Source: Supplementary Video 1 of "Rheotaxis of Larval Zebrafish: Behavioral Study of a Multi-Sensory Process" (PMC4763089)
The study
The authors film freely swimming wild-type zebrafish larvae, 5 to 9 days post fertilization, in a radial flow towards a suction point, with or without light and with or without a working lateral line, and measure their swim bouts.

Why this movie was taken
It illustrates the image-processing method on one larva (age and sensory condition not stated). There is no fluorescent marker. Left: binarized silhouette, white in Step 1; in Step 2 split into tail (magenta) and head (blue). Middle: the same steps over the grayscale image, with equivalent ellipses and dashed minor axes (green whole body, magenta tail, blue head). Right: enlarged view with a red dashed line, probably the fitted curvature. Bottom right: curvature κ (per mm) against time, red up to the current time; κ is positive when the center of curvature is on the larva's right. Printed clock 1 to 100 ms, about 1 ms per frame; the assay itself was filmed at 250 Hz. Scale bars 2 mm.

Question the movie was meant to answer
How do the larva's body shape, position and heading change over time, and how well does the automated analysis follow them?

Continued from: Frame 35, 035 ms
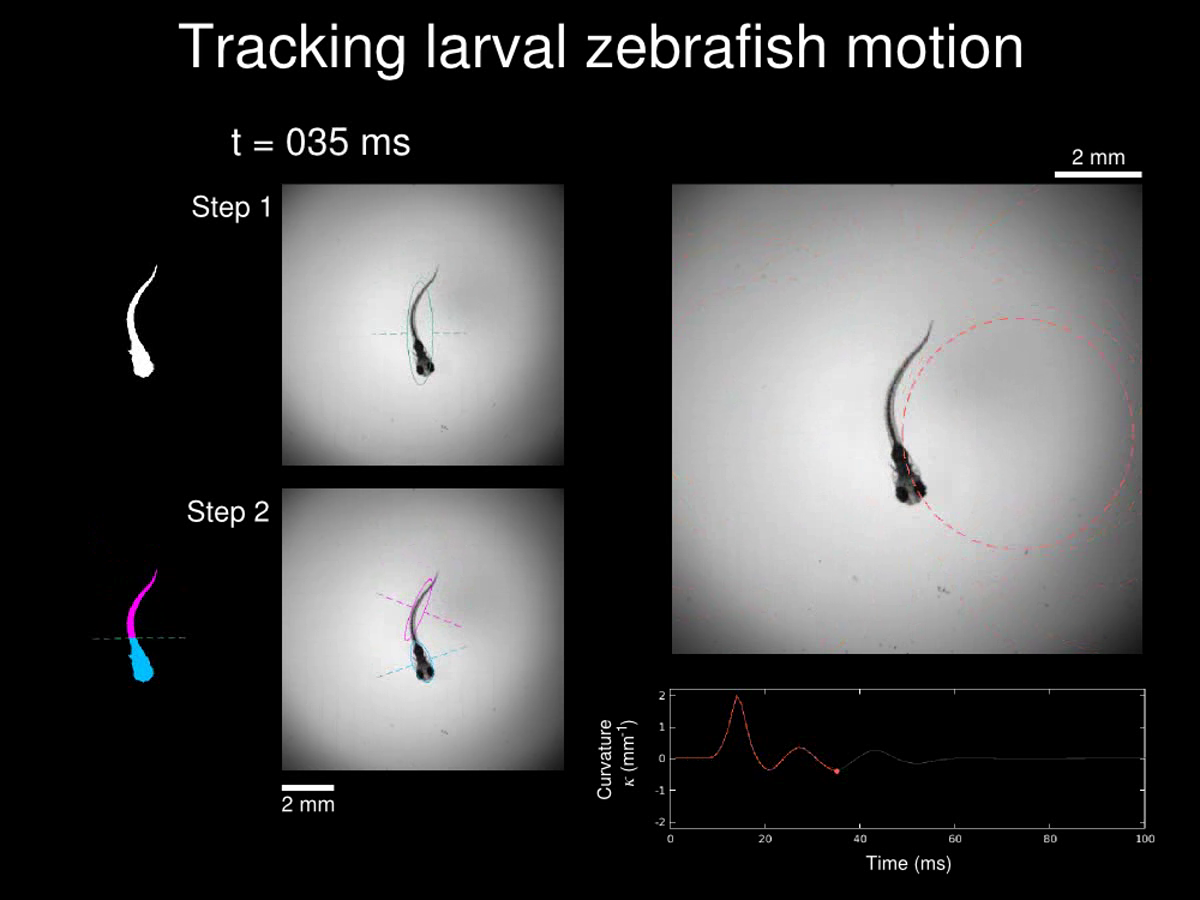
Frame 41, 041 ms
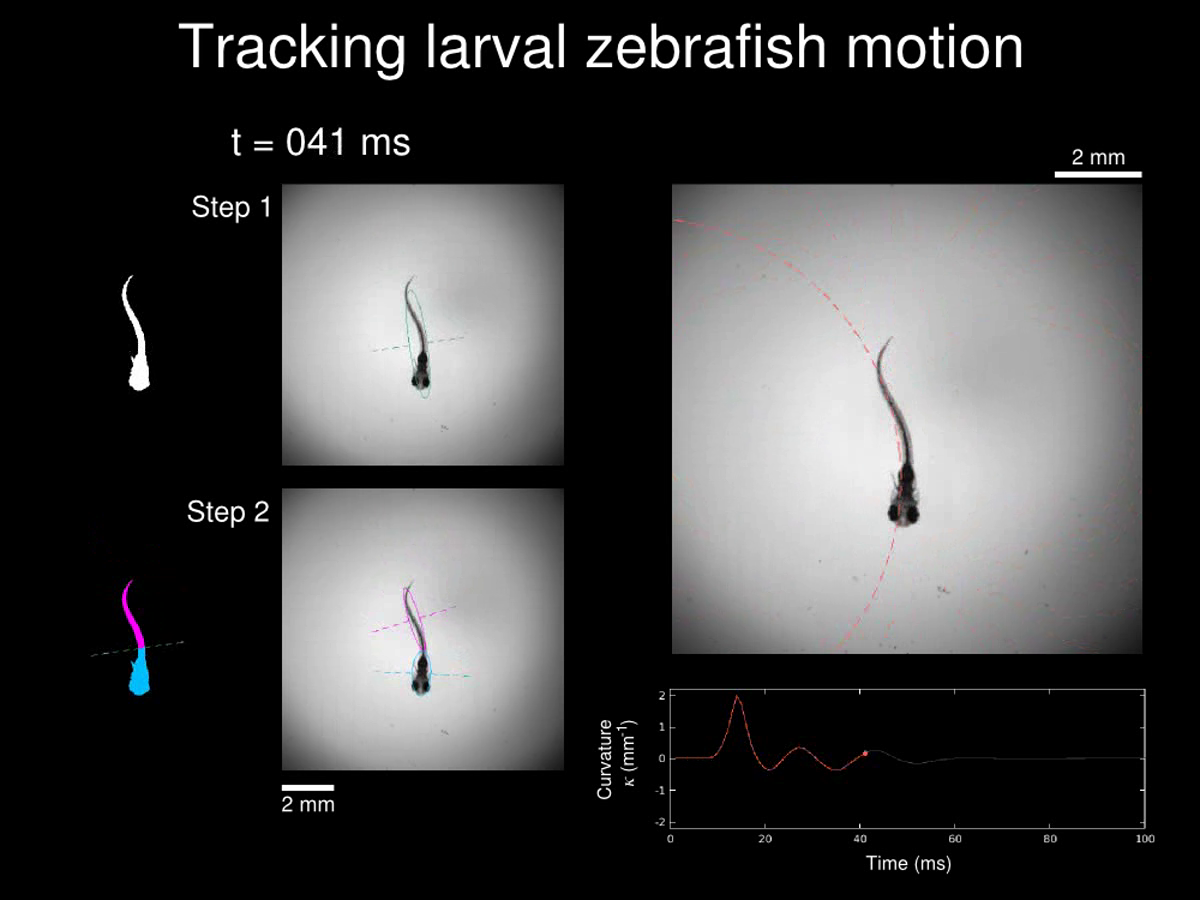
The larva begins its third rightward half-beat, with right-side muscle probably bending the front trunk as the last leftward bend runs out through the tail. The rear tail curls furthest left around 38–39 ms, even as the trunk behind the head reverses. By 41 ms a shallow S remains, its left curve confined to the rear tail, and the tip is sweeping rightward, by about 0.8 mm since 38 ms.

The head swings about 20 degrees rightward, bringing the net turn back to near 40 degrees. The whole-body centre advances about 0.45 mm in 6 ms, slower than during the first thrust, so drag is probably overtaking weakening strokes. The right pectoral fin swings out from the flank from about 35 ms, while the tail is bent left, reaches furthest near 39 ms and is already folding back by 41 ms. In other work larvae keep these fins folded in fast swimming, but in slower strokes open the one opposite the tail bend and close it as the tail comes across (PMC3281131). This timing fits such fin–tail coordination, though passive opening is possible.

κ crosses zero at about 39 ms, 15 ms after the previous upward crossing, so rhythm has slowed little, if at all. The flat fit again masks an S-shaped tail.

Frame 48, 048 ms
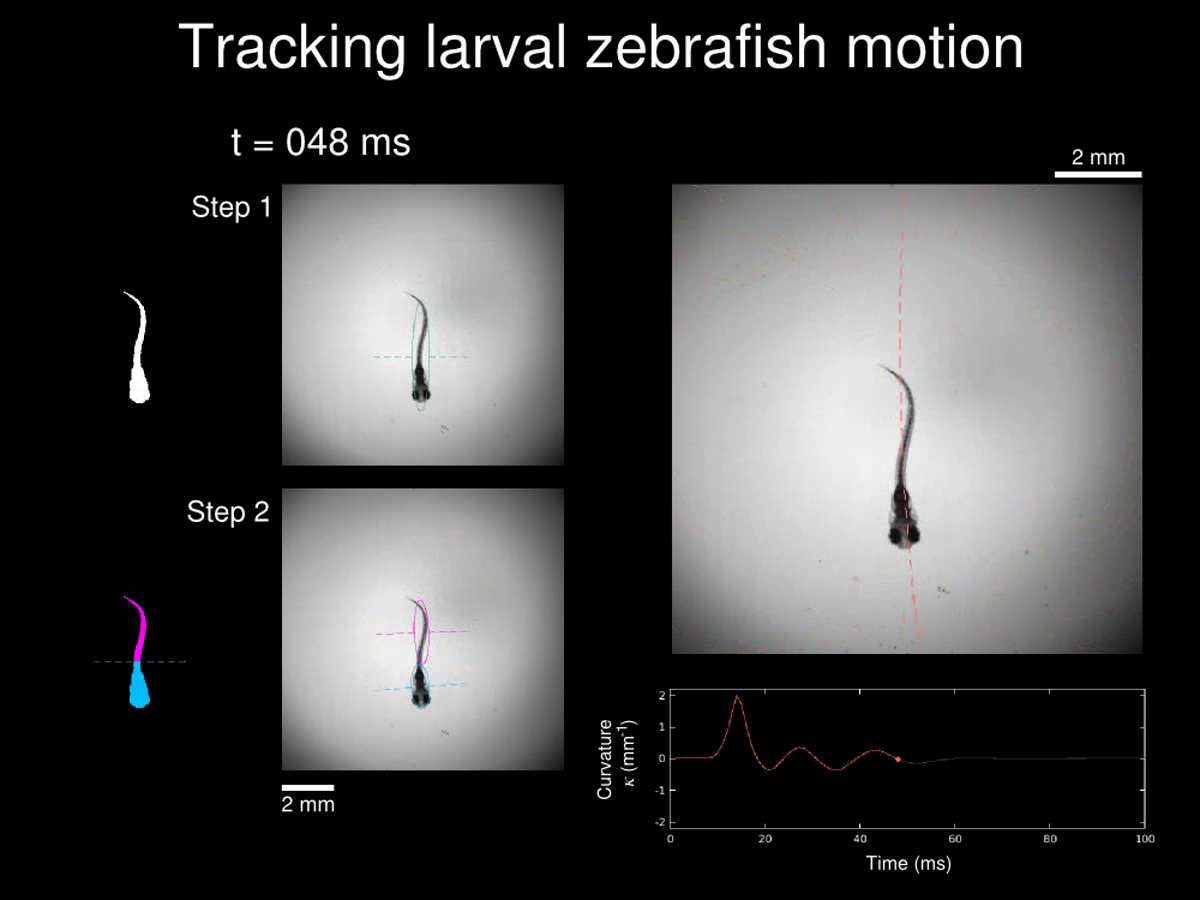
The larva completes its third rightward half-beat and begins the next leftward one. The right bend moves tailward, removing the tip's reverse curve by about 44 ms and leaving a C. The front trunk then straightens and bends slightly left, while the rear tail stays curled right. Left-side muscle is probably taking over rostrally, with elastic recoil possibly helping.

The head turns a few degrees farther right until about 43 ms, then roughly 12 degrees left, a smaller recoil than in the previous cycle, leaving about 30 degrees of net turn. The whole body still advances about 0.5 mm in 7 ms, so momentum and remaining thrust nearly balance drag.

κ peaks near 0.27 per mm at about 43 ms, some 15–16 ms after the last right peak, so the rhythm is weakening and perhaps slowing slightly. At 48 ms κ is near zero despite the S-shaped tail. The right pectoral fin folds back against the flank by about 43–44 ms, as the tail comes over to the right, and no matching opening of the left fin is seen. The fin thus moved once, in step with the tail, which suits stroke-linked fin movement better than sustained braking.

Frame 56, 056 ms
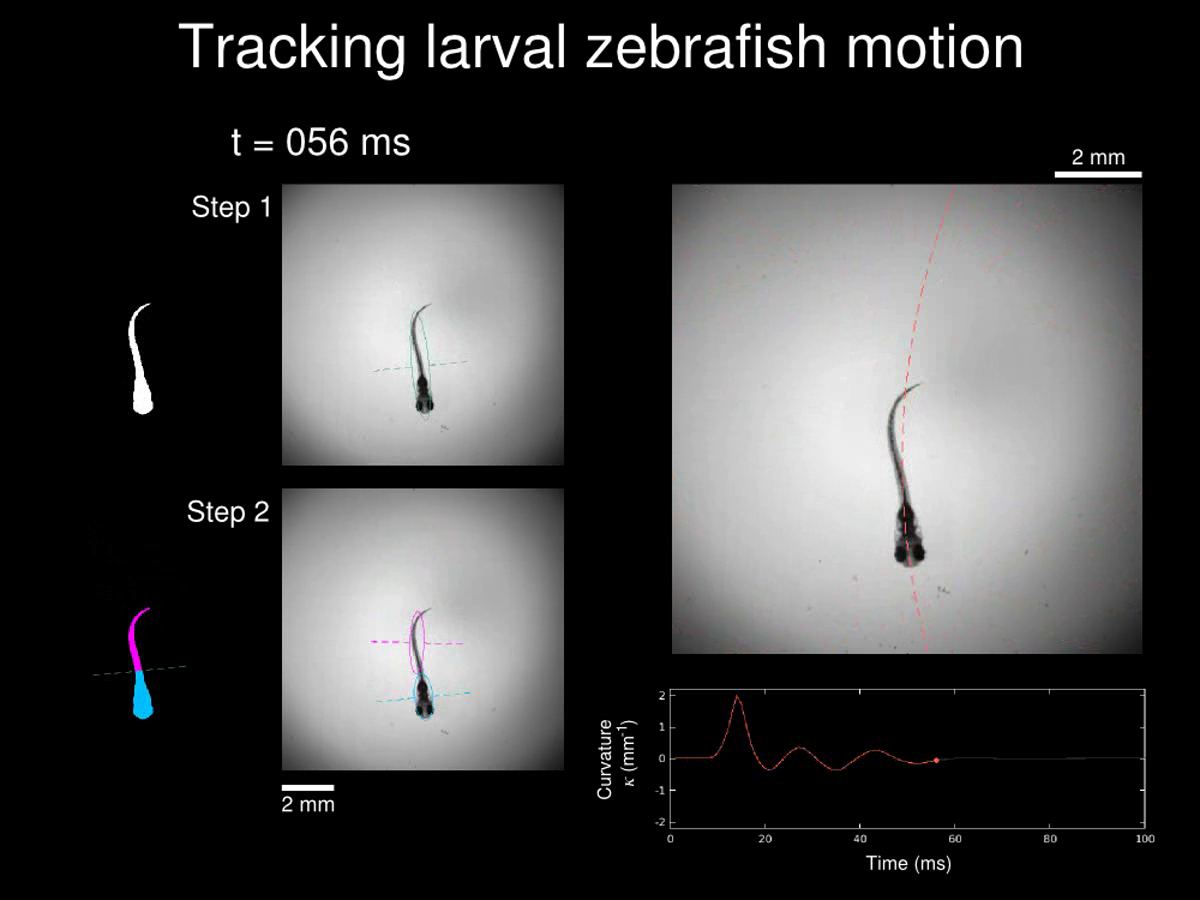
The larva makes its third leftward half-beat, the weakest so far, as the swim bout winds down. The tail's rightward curl runs out through the tip by about 53 ms. The left bend then moves back from the front of the tail and sharpens near the tip, so the wave still travels tailward. The tip sweeps about 0.9 mm leftward, mostly before 53 ms, yet the body centre advances only about 0.4 mm in 8 ms, slower than before. Drag is probably overtaking thrust.

κ reaches only about −0.15 per mm near 52 ms, under half the previous trough and some 17 ms after it, so left bends now weaken too and the rhythm slows. Left motor drive is probably fading, perhaps as excitation from the hindbrain ends. At most a slight right bend follows behind the head; the late tail curl may be largely passive.

The head turns a few degrees left, then back, keeping roughly 30 degrees of net turn. Near-zero κ again misses a strongly curled rear tail.

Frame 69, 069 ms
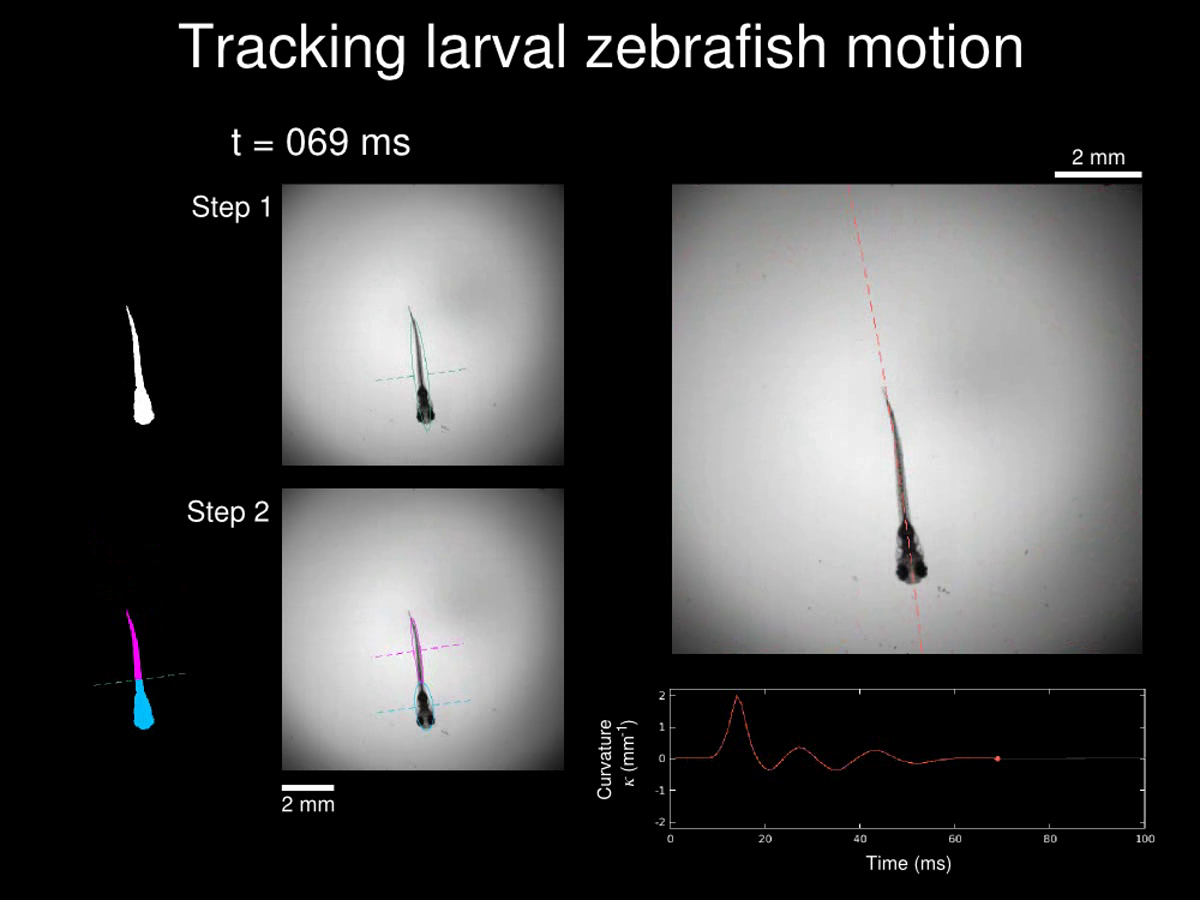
The larva has all but stopped beating and is coasting, its tail settling into line with the trunk. The last leftward curl shrinks toward the tip and is gone by about 65–67 ms, while the tip swings about 0.8 mm rightward, mostly before 63 ms. At 69 ms only a faint rightward bow remains.

At the earlier rhythm, another right peak was due near 60 ms, but κ barely rises above zero. The silhouette does show a faint right bend in the front of the tail around 58–60 ms, about a third as deep as the last one, which fades as it passes back and is masked in κ by the opposite curl behind it. Right-side drive has therefore probably become too weak to make a full stroke, leaving elastic recoil and water drag to straighten the tail; the faint bend could itself be recoil.

The body centre advances about 0.4 mm in 13 ms, roughly 60% of the previous speed and still slowing, as expected when drag acts with little thrust. The head hardly rotates, keeping a little under 30 degrees of rightward turn. Near-zero κ now reflects a truly almost straight body, and the fit follows it well.

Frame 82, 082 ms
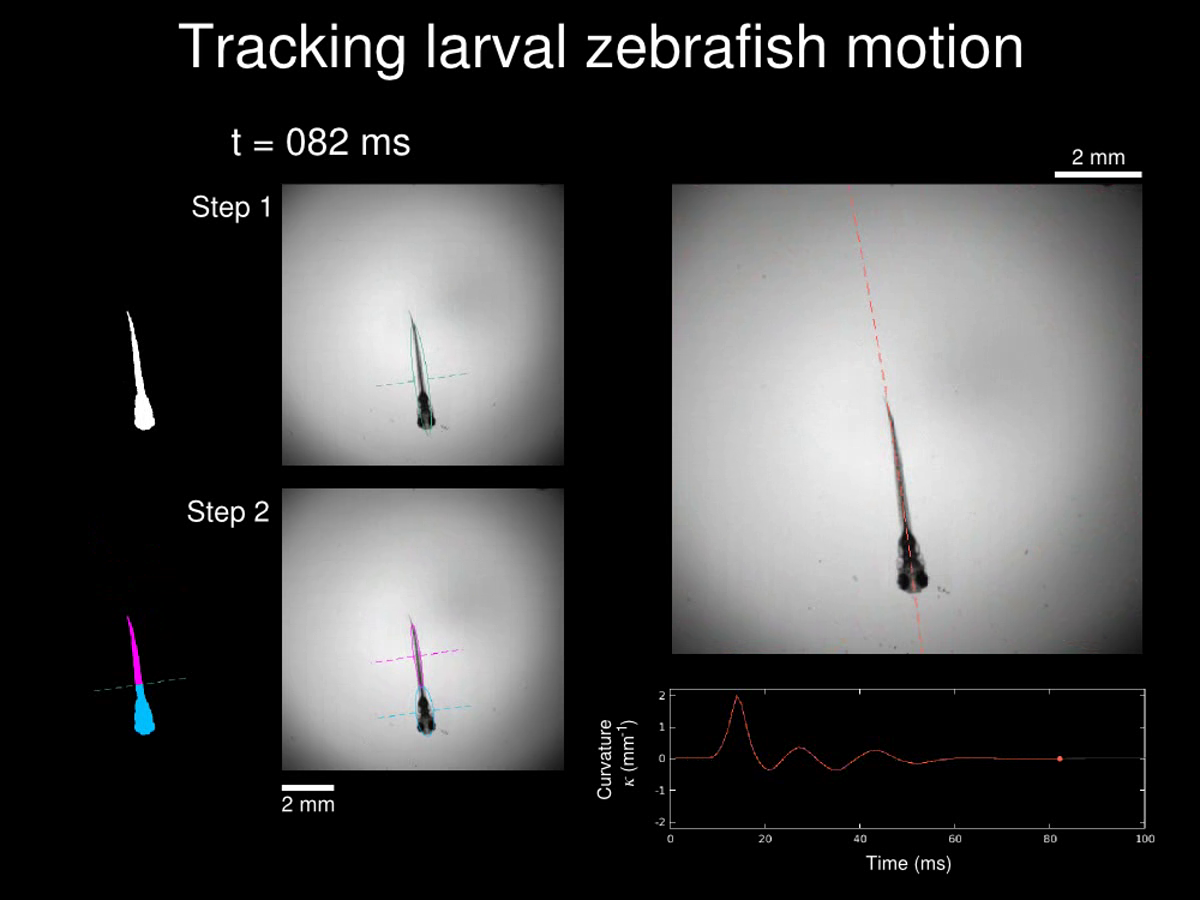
The larva keeps gliding with no new tail beat, losing momentum to water drag. Its whole body advances only about 0.2 mm in 13 ms, roughly 15–20 mm per second and clearly slower than in the previous interval. At this size and speed, viscosity and inertia both matter, so a glide fades within a few body lengths at most. Slow drift in the assay's flow could contribute, but nearby particles hardly move, which favours a glide if they are not stuck to the dish.

Head and tail stay aligned and κ remains flat near zero. The slight rightward bow of the rear tail eases a little without swinging to the other side, as expected of passive settling. This strengthens the view that rhythmic spinal drive has ended, although weak postural muscle tone would be invisible here.

Heading is unchanged, so a rightward turn of a little under 30 degrees now looks like the bout's lasting result. The nearly straight fit follows the body closely.

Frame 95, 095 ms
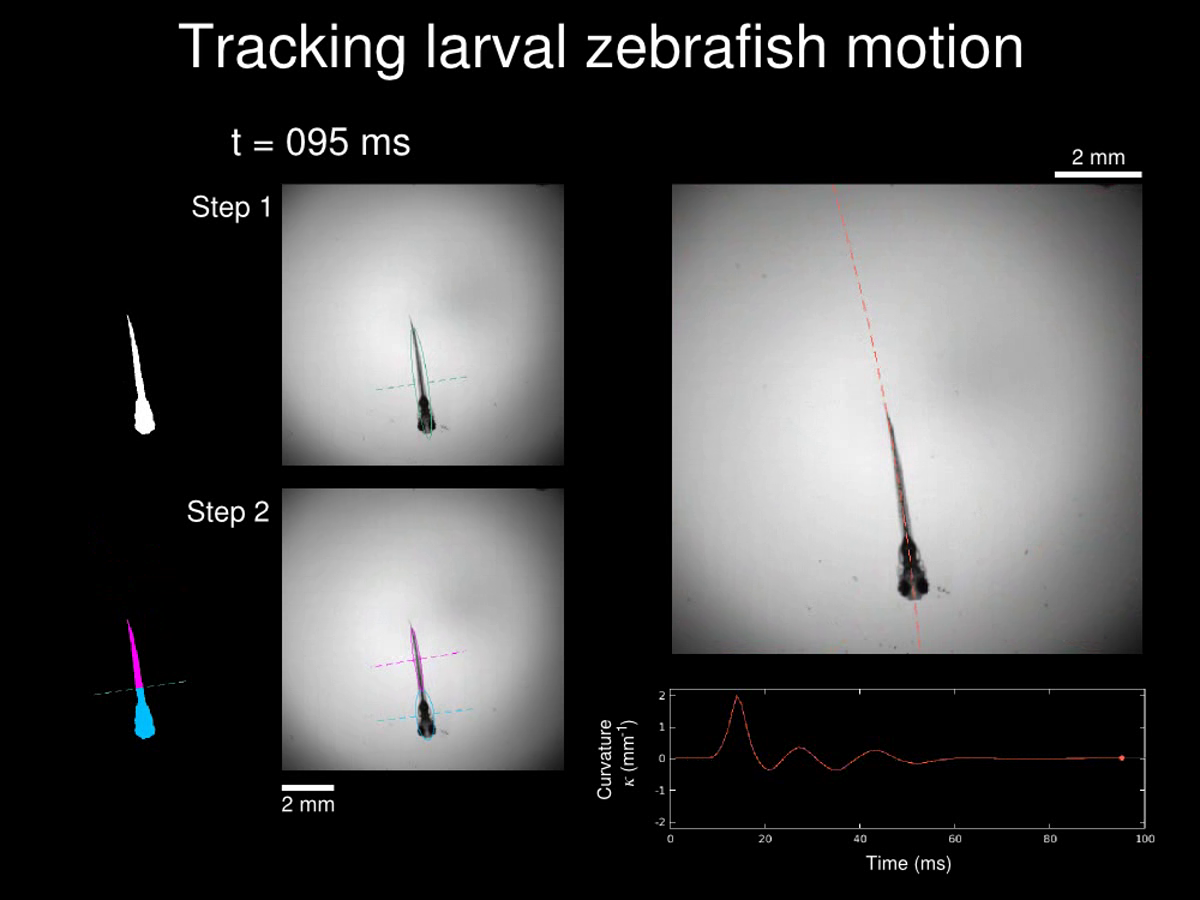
The larva is nearing the end of its glide, with no tail beat in this interval. Its body advances only about 0.1–0.2 mm in 13 ms, roughly 10–13 mm per second, continuing the slowdown expected when drag removes momentum. Nearby particles still hardly move, so carriage by the flow looks minor.

The rear tail loses most of its remaining slight hook and lines up with the trunk. κ rises only to about +0.02 per mm, too little to distinguish a faint rightward bow from measurement error, so it is not evidence of a new turn. No new bend has formed behind the head for some 35 ms, more than two earlier beat cycles, which favours a true bout end over a missed stroke. Hindbrain excitation to the spinal circuits has probably ceased, though neither is visible.

Heading holds at just under 30 degrees right of the start, and the fit follows the straight body closely.

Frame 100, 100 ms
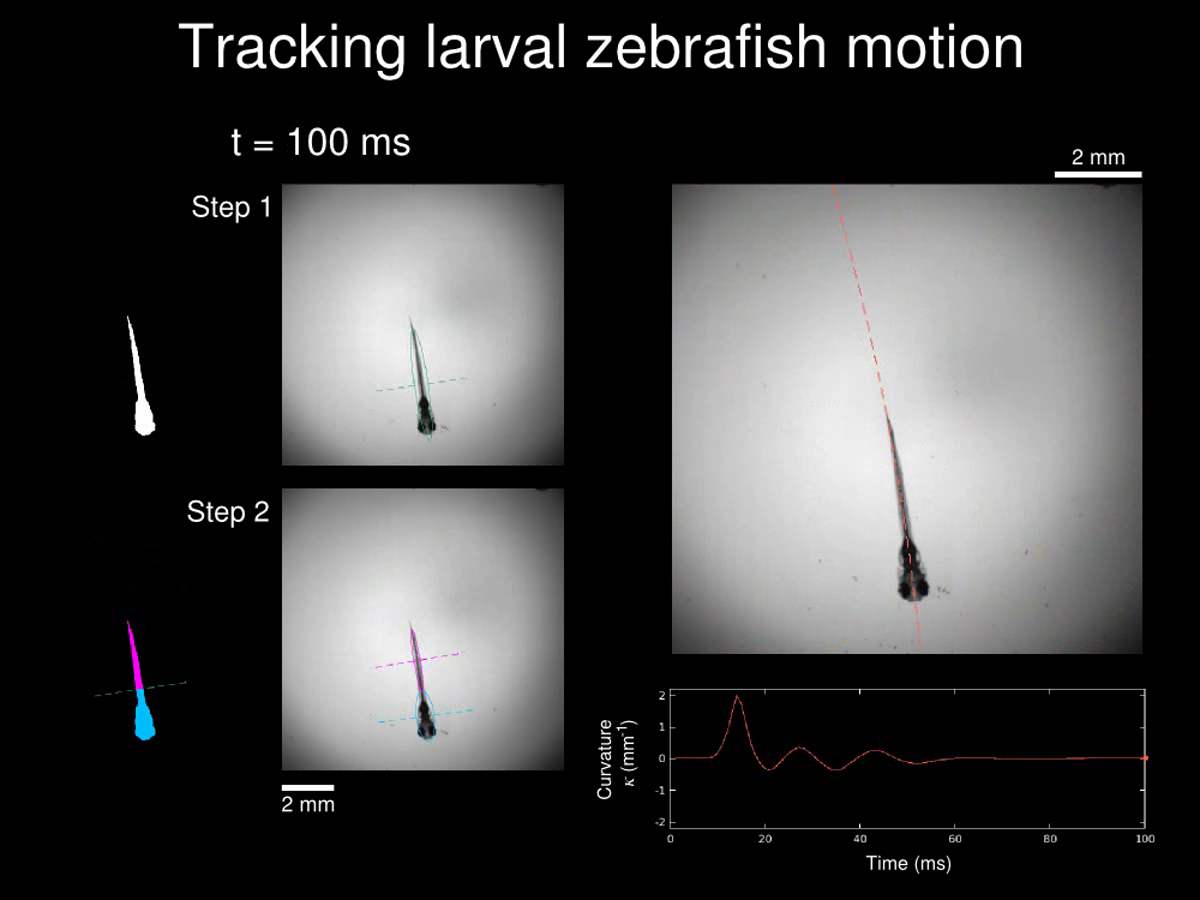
The larva is still in the last, slow part of its glide, straight-bodied and without a new beat. Its body advances no more than about 0.05 mm in 5 ms, close to the measurement limit, so the movie ends before showing whether it stops completely. Heading stays just under 30 degrees right of the start and κ stays at zero, so neither flank is detectably bending the trunk. Alternating motor drive therefore probably remains off.

Active bending lasted only about 50 ms: a large right turn, then weaker left-right strokes whose spacing lengthened from roughly 13–14 to 16–17 ms. That fits a brief hindbrain command that sets direction and engages a spinal rhythm which then fades, but no neural activity was recorded, and the trigger and sensory cause remain unknown.

The analysis follows heading, beat timing and the side of the main bend well. A single curvature, however, cannot describe the travelling S-shaped wave, and near-zero κ means a straight larva only when the silhouette agrees, as here.

